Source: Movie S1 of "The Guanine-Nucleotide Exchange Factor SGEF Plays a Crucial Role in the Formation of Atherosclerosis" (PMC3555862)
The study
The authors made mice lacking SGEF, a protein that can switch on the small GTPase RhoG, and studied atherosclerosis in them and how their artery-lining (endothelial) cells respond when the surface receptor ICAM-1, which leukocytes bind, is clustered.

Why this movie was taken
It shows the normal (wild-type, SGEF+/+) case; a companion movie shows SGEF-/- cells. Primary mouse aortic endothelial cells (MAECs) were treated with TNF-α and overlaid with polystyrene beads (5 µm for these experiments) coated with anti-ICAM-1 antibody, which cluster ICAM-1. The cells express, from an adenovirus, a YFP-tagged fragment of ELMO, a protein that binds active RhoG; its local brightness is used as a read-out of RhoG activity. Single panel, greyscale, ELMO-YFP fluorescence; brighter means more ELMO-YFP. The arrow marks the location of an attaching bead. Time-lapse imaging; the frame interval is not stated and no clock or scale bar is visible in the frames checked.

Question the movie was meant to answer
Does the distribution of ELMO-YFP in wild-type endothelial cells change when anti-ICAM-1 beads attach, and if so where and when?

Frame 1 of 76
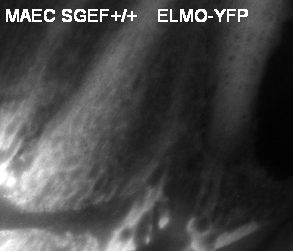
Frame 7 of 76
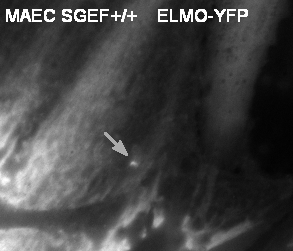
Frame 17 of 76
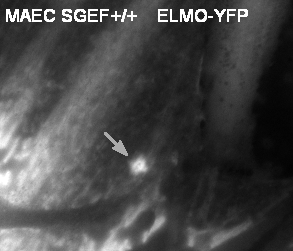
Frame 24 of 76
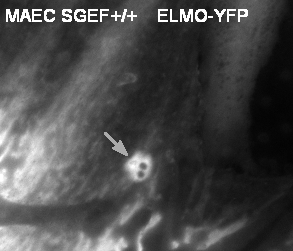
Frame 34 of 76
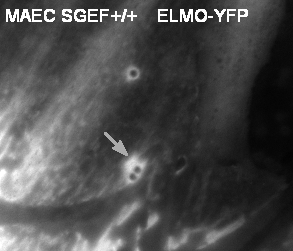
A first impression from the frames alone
First ELMO-YFP crescent lies more than one bead diameter from the holes that later appear. Seen: the crescent (frames 6-9) and the solid bright patch (frames 13-17) contain no clear bead hole. By frame 20 two sharp holes lie on the marginal side of the patch, about one to two bead diameters from where the crescent began, and the brightest material stays on their inner side. The pair then drifts part of the way back by frame 34, while the second collar drifts the other way, so stage drift does not explain it. Inference: the first contact may have nucleated a travelling ruffle that reached out and captured beads (an arm curls around a dark pocket in frame 18), or beads were pulled down into membrane that was already active. An accumulation that precedes and reaches toward its target would differ from simple recruitment beneath a fixed bead.

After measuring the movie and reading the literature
RhoG sensor brightens beside, not under, visible beads
At one of two sites in one movie of mouse artery-lining cells, a RhoG sensor first lit up about one and a half bead widths from where bead-shaped holes later appeared, but many beads hover unseen above the imaged plane, so this need not mean that the cell responded away from a bead.

The test that would settle this cannot be run. Nobody recorded the beads separately or gave us depth, so what touched the cell at the first crescent is unknown.

What is seen is a real offset, at 1 of 3 sites. A crescent of ELMO-YFP is absent in frame 5 and present in frame 6. Two bead holes are sharp by frames 20-21, about 15 and 19 px away, or 1.4-2 bead diameters, while local drift is 1.4 px or less. The patch grows about fifteen-fold in half-maximum area; its brightest point shifts up to about 10 px towards the beads in frames 18-19 and returns.

The reader's idea that accumulation preceded its target is weakened but not excluded. Frame 12 is a focus jump that reveals many beads above the cells. One ring lies 1.6 px from the upper bead's later place, closer than 99.5% of random positions, though the test was chosen afterwards. A pocket is measurable there in frames 18-19, weakly in 17. So the upper bead was probably beside the patch before its hole was sharp.

Several measurements go against a tidy story. The lower bead has no ring in frame 12. The pocket I thought I saw in frame 14 failed its control test, so the upper bead may not have stayed in place. Ring-like features round the crescent do not exceed chance. My failure to see a bead over the core means little: a synthetic ring added there hardly changed the score.

I favour ordinary ICAM-1 docking that began at one small contact and spread round neighbouring beads, at about 45%. A hidden bead on the core is close behind, at about 33%. A bead-independent travelling ruffle is unlikely.

The offset does not repeat. The second collar in this movie centres within a few pixels of its hole, and the arrowed SGEF-/- bead in Movie S2 shows a weak, nearly concentric patch and then a ring. Two counterexamples and one event support no general claim, nor any comparison of genotypes.

The paper shows these stages in Figure 6B and puts its bead arrowheads on the hole-free patch, but plots only intensity in a circle. The nearest opened precedent is ruffles rolling over particles in macrophages; anti-ICAM-1 bead recruitment in endothelium is known. As inference, an 8.3 µm circle would read differently if centred on patch or hole, and brightness here cannot separate RhoG activity from piled-up membrane.

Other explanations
A. A bead above focus sat on the crescent/core, so all is recruitment under beads (about 33%). For: bead-sized arc; many beads hover above the plane. Against: no ring or hole seen over the core. That absence carries almost no weight: adding a synthetic ring of median amplitude to the core changed the ring score only from 0.66 to 0.68 in frame 12 and from 0.62-0.63 to 0.68-0.72 in frames 7 and 10, and frame 31 is clipped.
B. Beads touched at the crescent and then rolled or were displaced about 15 px (about 12%). For: the pair later moves about 8 px; the lower bead is unaccounted for in frame 12. Against: a ring at the upper bead's later place in frame 12.
C. A travelling ruffle, independent of beads, that reached out and captured them (about 8%). For: arm round a pocket in frames 18-19; the brightest point shifts towards the beads then and returns. Against: a ring, probably the upper bead, was beside the patch by frame 12, and the other 2 sites examined are near-concentric.
D. Focus or drift alone (about 2%). Against: local drift is 1.4 px or less against 15 px. Focus probably does contribute to the late, sudden holes.

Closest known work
Nearest opened: PMC7948798 (passages): in macrophages, ruffles extend and roll over complement-coated particles. Same kind of lateral wrapping; different cell, receptor and marker. What would be left as new is only the setting, ICAM-1 beads on endothelium with a RhoG read-out, and only if spreading were proved.
PMC2893160 (opened, passages): anti-ICAM-1 beads recruit ICAM-1-GFP; dorsal ICAM-1 filopodia are motile. Same stimulus, no RhoG read-out; no offset in the passages read.
PMC3555862 (opened): the source; shows the stages, not the offset.
PMC4701507 and PMC8042924 (abstract openings only, not opened): TNF-alpha-induced apical protrusions without leukocytes; Rac1-induced ruffles without a particle template. Relevant to rival C.

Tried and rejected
An apparent tethered bead swinging round the crescent in frames 6-11: ring scores not above random positions, dropped. A pocket from frame 14 on: failed against control angles in frames 13-16, dropped; only frames 17-19 kept. Using the missing ring over the core as evidence against a hidden bead: the sensitivity test failed, dropped. First drift script failed. The mid-cell drift region was discarded because it followed the second collar. The second collar's ring match in frame 12 (4.6 px, null 0.04) is too loose to use. In Movie S2 blob and ring trackers disagree by 3-6 px, so ring position was used.

